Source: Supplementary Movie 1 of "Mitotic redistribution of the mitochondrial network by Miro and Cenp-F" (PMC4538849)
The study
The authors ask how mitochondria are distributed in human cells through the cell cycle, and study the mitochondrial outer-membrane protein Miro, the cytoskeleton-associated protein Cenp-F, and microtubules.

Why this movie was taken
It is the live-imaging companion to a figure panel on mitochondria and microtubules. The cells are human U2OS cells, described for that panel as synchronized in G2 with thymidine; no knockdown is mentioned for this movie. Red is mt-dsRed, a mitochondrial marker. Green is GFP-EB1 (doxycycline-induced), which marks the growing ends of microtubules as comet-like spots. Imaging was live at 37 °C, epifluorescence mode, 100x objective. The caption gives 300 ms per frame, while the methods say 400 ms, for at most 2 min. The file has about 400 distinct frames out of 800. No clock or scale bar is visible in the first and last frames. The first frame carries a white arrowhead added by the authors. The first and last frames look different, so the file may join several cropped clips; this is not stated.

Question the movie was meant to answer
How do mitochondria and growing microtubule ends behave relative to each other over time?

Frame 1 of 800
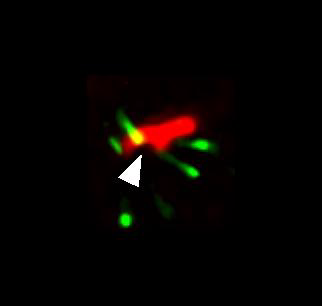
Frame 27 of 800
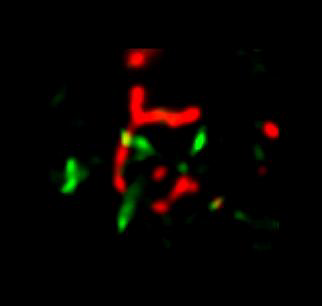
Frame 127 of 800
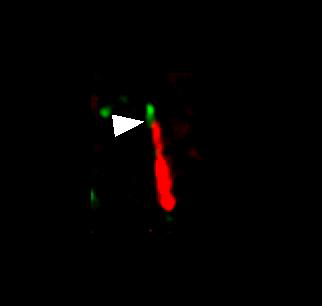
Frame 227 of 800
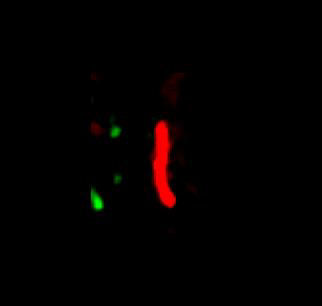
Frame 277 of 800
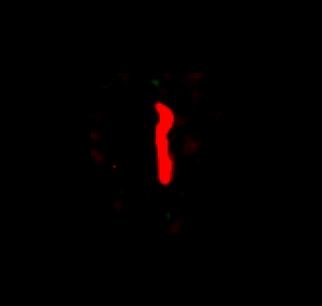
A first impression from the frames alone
Mitochondrial membrane, and even whole mitochondria, appear to ride with growing microtubule tips. Seen: a side tubule forms with EB1 beside its leading end, a short free mitochondrion moves with an EB1 spot at its front, and a longer one advances while EB1 sits at its end. Motion follows the comet in direction and timing and stops after it leaves. Established: mitochondrial transport is usually explained by kinesin and dynein walking on existing lattice, whereas ER tubules are known to follow growing tips. Inference: mitochondria can also couple to the growing end, through a tip-associated linker such as Miro-bound Cenp-F, which this movie does not label or perturb.

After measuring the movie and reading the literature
Mitochondria move with growing microtubule tips, as published
In three of four clips chosen by the authors, a mitochondrial branch, a whole small mitochondrion or a mitochondrial end moves along with a growing microtubule tip, loosely and with exceptions, which is what the source paper itself reports.

The tests that would settle the cause (loss of Cenp-F, Miro or kinesin-1, or low nocodazole) cannot be run on this movie, and the paper has no other. What follows is about co-motion in four clips chosen by the authors.

Clear co-motion is present in three of the four. In the first a side tubule grows with EB1 at its tip, at about the comet's pace, continues for two steps as EB1 fades, then recoils. In frames 27-39 a comet passes through, raises a small bulge and goes on alone. The small mitochondrion advances behind one comet, stalls when it moves on, then is turned and carried by a second comet that outruns it, at about 7.8 against 4.5 px per step. The long mitochondrion advances and retreats repeatedly. Its upper-end velocity correlates with EB1 there (r about 0.4, zero lag), above all shifted versions of the record; the far end follows only in part. Bleed-through does not explain this.

The evidence against a tight link is as clear. In the long mitochondrion EB1 is present at or just before the start of all four advances but also of all four retreats. One 10-px retreat happens with EB1 there throughout, and two of five EB1 visits bring no net advance. The lower end shows no coupling beyond chance. So "motion stops after the comet leaves" holds for the first run of the small mitochondrion and only on average for the long one.

The interpretation is therefore partly supported. Loose coupling to growing tips is the best account for these three mitochondria, at about 0.6. A motor behind the tip, or mitochondrial ends that rescue microtubules, remain open; the paper mentions both. Cenp-F as the link is not seen here. It rests on the paper's knockdown count, on Cenp-F at comet tips and mitochondrial tips, and on its loss from mitochondria without Miro. A later Miro-binding mutant supports it for mitochondrial spreading, not for tip tracking in the passages I read.

Nothing biological is new. The abstract, Results, Fig. 4c-e, Supplementary Fig. 5 and the movie legend state the finding. Fig. 4c shows the first clip and the small mitochondrion, and Fig. 4d has a kymograph that matches the long one. What I add is a shift control on one mitochondrion and a rough measure of slip.

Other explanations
1. A plus-end motor pulls the mitochondrion along the same microtubule while a comet happens to lead. For: comets outrun mitochondria; authors say motors may take part. Against: mean motion turns inward when EB1 is absent, though the end still advances in 12-19% of those steps. About 0.25 as sole cause, higher as a helper. Untested here.

2. The mitochondrial end promotes microtubule rescue or pausing, so EB1 marks the end rather than drives it. For: the paper reports rescues, pauses and catastrophes enriched at mitochondrial tips; zero lag gives no direction; EB1 is present at retreats too. About 0.1 as main cause.

3. Chance overlap plus selection. Shifted records reject chance timing for clip C's upper end, but for 1 mitochondrion only; clips A and B are too short for that test. The siCenp-F count argues against it. Below 0.05.

4. Bleed-through, drift or focus. Median green inside bright red is 0-1 in five frames (90th percentile 6-7 in four, 39 in frame 187, where a comet lies alongside). Below 0.02.

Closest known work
PMC4538849 (source, opened): nearest known; same clips, same claim, same proposed Miro-Cenp-F link. What is left as new: no biology, only a time-shift control and slip measured on 1 mitochondrion.

PMC6428352 (opened, passages): Cenp-F unable to bind Miro reduces mitochondrial spreading in U2OS; mutant mice develop normally. It tests the link for distribution; the passages read show no EB1 co-motion. It cites the lab's 2017 paper on CENP-F coupling cargo to growing and shrinking ends (PMC5576903; tried, not available).

PMC7090928 (opened, passages): reconstituted EB-based tip attachments move membrane without motors, can cooperate with kinesin, and cite the source for mitochondria. In vitro, not mitochondria.

PMC4457142 (opened, passages): motor-independent mitochondrial distribution through mmb1p in fission yeast; no comet co-motion in the passages read.

PMC5793800 (opened, passages): Miro knock-out mice and cells; cites the source, no tip-tracking test in the passages read.

PMC6013701 (search opening only): length of rod mitochondria during motor transport; a lead for rival 1.

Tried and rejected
First tracking of clip C jumped at frames 107-109 where the mitochondrion thins; redone with gap closing and a median filter at three thresholds. Coupling at the lower end not claimed (p 0.09-0.21). EB1 at the start of an advance rejected as evidence of cause, because EB1 is equally present at the start of retreats. Episode counts shift slightly with threshold (4 advances and 4 retreats at 60 and 128, 5 and 5 at 80). Retraction "when EB1 leaves" was too strong in my first version: it fits 137-143 but not 109-119. Mitochondrion against free-comet speed is weak within clips A-C (0-2 free tracks). Bleed-through tested and rejected.

